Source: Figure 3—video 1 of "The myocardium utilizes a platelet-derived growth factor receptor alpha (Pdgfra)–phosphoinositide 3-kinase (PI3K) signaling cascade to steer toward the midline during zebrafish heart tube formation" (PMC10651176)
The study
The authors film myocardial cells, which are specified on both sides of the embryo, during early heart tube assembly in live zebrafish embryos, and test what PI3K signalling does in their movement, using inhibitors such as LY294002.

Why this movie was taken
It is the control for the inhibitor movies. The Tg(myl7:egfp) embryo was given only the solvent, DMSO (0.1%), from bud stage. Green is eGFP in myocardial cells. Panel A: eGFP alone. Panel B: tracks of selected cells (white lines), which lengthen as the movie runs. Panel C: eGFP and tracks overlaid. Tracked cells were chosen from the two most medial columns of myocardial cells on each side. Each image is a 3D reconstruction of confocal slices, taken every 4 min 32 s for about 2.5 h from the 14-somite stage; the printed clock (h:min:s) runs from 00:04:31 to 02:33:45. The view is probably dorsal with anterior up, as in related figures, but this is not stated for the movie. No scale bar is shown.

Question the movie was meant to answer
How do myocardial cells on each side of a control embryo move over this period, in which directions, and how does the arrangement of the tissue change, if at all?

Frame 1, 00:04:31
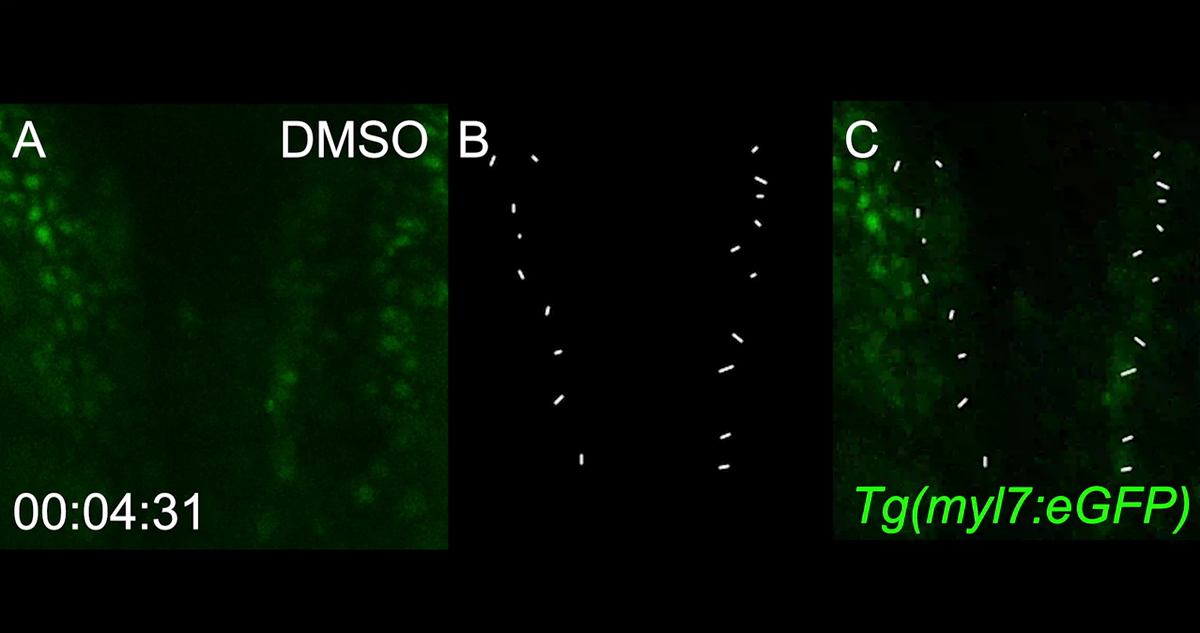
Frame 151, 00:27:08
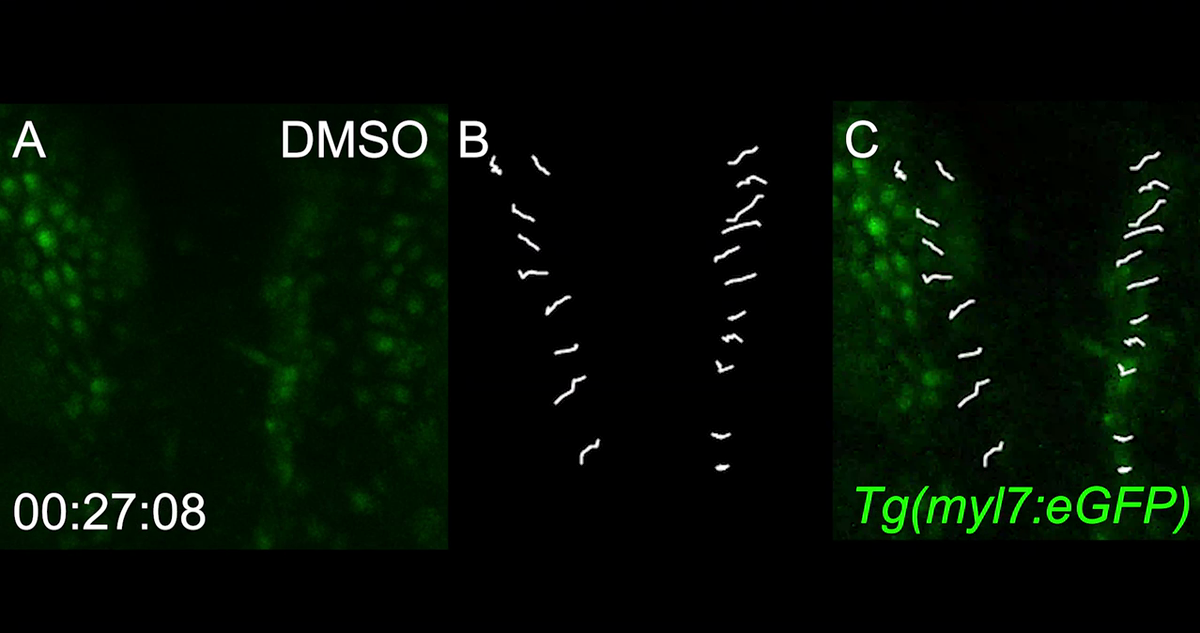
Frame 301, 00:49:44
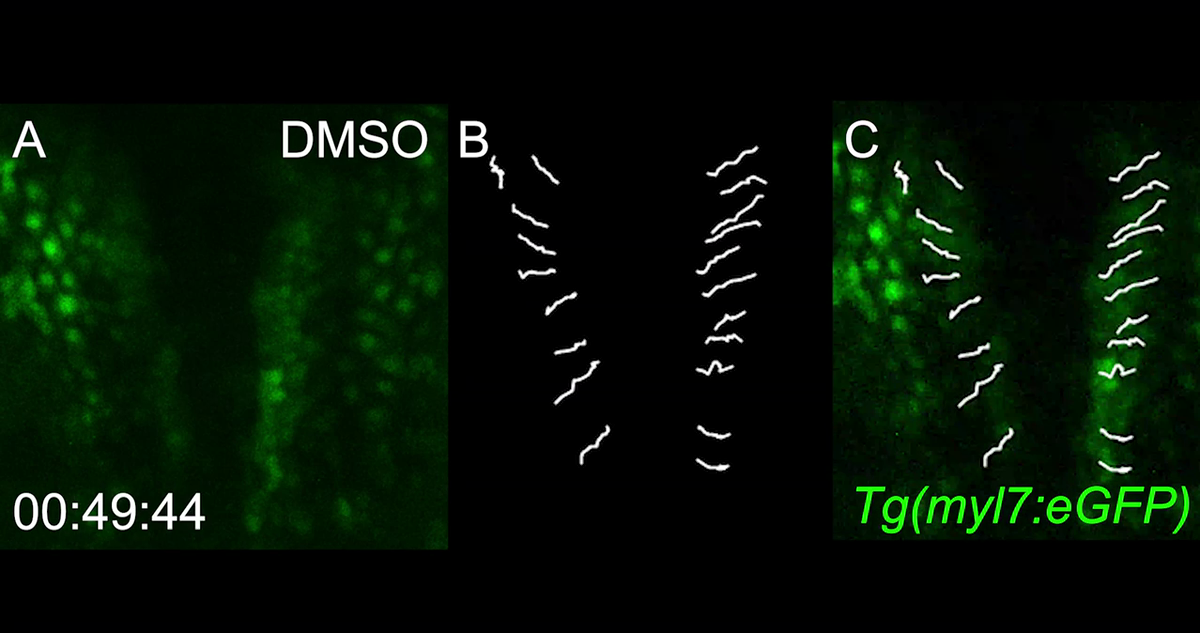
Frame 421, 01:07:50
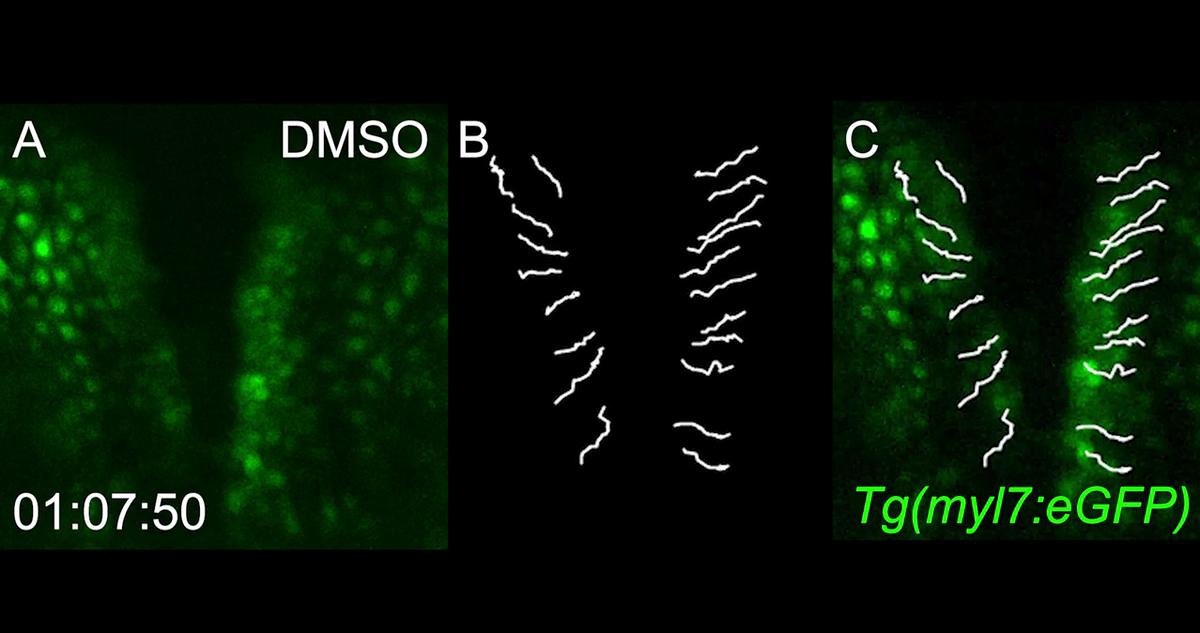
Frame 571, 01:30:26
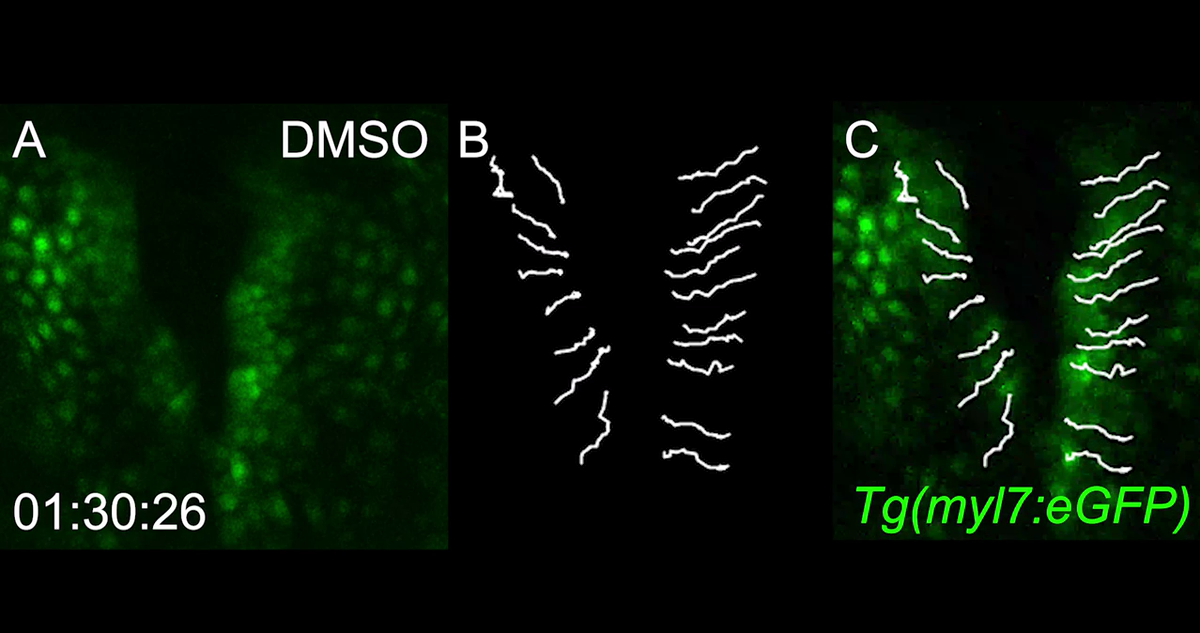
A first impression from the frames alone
A faint midline spot becomes a spindle, crosses against the myocardial flow and docks on the right sheet. Seen: a very faint spot lies in the midline up to about 00:09. It is elongated by 00:13 and moves toward the right sheet, while right myocardial cells move the opposite way. Its tip reaches the sheet at about 00:22-00:27. It looks longest and most process-like at 00:31, is shorter at 00:36 and cannot be distinguished at 00:40. The lengthening and shortening look more like a protrusive cell than debris. Inference: it could be an early macrophage or an endocardial/vascular precursor with weak or ectopic reporter, or a myocardial cell that left its sheet. The background describes no such lateral-going cell. Autofluorescence or a passing object at another depth is also possible, and identity between the early spot and the spindle is not proven.

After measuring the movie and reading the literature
A roaming midline cell reaches the heart sheet
In one control zebrafish embryo, a faintly glowing cell in the gap between the two heart-forming sheets stretches out, travels sideways several times faster than heart cells usually do, and reaches the right sheet, where it can no longer be followed; what kind of cell it is has not been tested.

Three tests that would identify this cell cannot be run on the deposited movie: depth, a second channel, and a lineage marker. Cell type and mechanism are therefore untested. What can be checked is the movement, and it is real: one cell-like object in one control embryo.

At 4.5-9 min it is compact and lies in the midline gap. From 13.6 min it is a thin spindle, longest (56-65 px, about as many um) at 18-23 min. Its tip reaches the right sheet at 22-27 min, a 35-px stub remains at 36 min, and nothing comparable is left in the gap at 40 min. It averages about 3 um/min, by a scale bar read by eye, against about 0.5 um/min plotted for myocardium. Left-sheet tissue does not shift with it, and it is also in the separately rendered movie of the same embryo. The first reader was right about the event, but length peaks earlier than stated, and later shortening is partly loss of the front against the sheet. The opposite myocardial flow is seen in the authors' tracks; my own edge measurement shows no medial advance of the right sheet until after about 27 min.

The exact crossing was not seen in either of the two informative independent movies, and a second midline spot in this embryo stayed put. The wider class does recur in both. In the inhibitor movie, midline cells round up, stretch and meet; a pair stretches to the left sheet's edge, while another cell travels away from that sheet. In the control half of the protrusion movie, two midline cells are seen by eye; one ends against the left sheet and one stays in the gap. These are visual readings without identity proof.

Endocardial progenitors occupy the midline by 15 somites, and movies of an endocardial reporter include a few presumed myeloid cells. Speed leans to myeloid, position to endocardial; neither is decisive. Endocardium lies mostly ventral to myocardium by 20 hpf, so a cell slipping beneath the sheet would vanish in projection. 'Docking' is contact in projection only. A cardiomyocyte rejoining the sheet remains possible: the sheet patch does brighten as the spindle vanishes, but it was relatively brighter still at the start.

The paper does not mention such cells in the passages read; its tracking was confined to the two medial columns, and its figure times skip the event. The ordinary reading is likeliest: a known kind of migratory cell made visible by weak reporter signal. What remains new is one lateral crossing, a lead for two-reporter imaging.

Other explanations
1. Stray myocardial cell rejoining its sheet (about 17%). For: reporter positive; in LY a bright midline pair is nearly as bright as the sheets; the bright sheet patch rises 47 to 60 grey levels as the spindle disappears while the sheet rises 27 to 32, a relative gain of about 10%. Against: weak signal, about six-fold higher speed, the patch was bright before contact, and its ratio to the sheet was higher still at the start (2.4).
2. Neural crest, endoderm or other cell with leaky reporter (about 5%). Not testable here.
3. Long protrusion from a right myocardial cell (about 2%). Against: separate from the sheet, with a dark gap, until 18-22 min.
4. Debris, autofluorescence or a passing object (about 3%). For: one channel, no depth, display movie. Against: shape change, consistent path over 8 time points, similar cells elsewhere.
5. Drift, splice or compression artefact (under 1%). Against: left sheet does not shift; also present in the separately rendered Fig 3-video 3.

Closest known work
Nearest: PMC9148566 (opened, passages): endocardial progenitors leave bilateral sites at about 12 somites, are at the midline by 15 somites, and movies include a few presumed myeloid cells. Same: stage, place, motile cells. Differs: endocardial reporter; no lateral-going cell meeting the myocardium in the passages read. What is left as new: one myl7-reporter-positive midline cell going laterally to the right sheet, n = 1.
PMC5298878 (opened, passages): myocardial tracking, fli1a-labelled endocardial precursors at the midline. No such wanderer in the passages read.
PMC5374395 (opened, passages): endocardium reaches the midline before myocardium, mostly ventral to it by 20 hpf (citing Bussmann 2007), which could hide a cell. Differs: in situ stills.
PMC10560569 (opened, passages): midline endocardial cells have some role in angular myocardial movement. No single-cell lateral event in passages read.
PMC10651176 (source, opened, passages and Methods): not reported.
Bussmann 2007 and Holtzman 2007 not read, only cited through the above.

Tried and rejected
Merger with the bright sheet patch: ratio of patch to sheet goes 1.7 to 1.9 at loss of the spindle but was 2.4 at the start and is 1.7 again by 50 min, so neither shown nor excluded. High-pass filtering does not reveal the cell inside the sheet at 40 min. My own test of opposite sheet flow failed to show medial advance during the approach. LY versus DMSO counts of midline cells not compared: one embryo each, and LY embryos are hours older. Literature searches for myl7 reporter in early endocardium or myeloid cells and for myeloid speed gave no direct match.

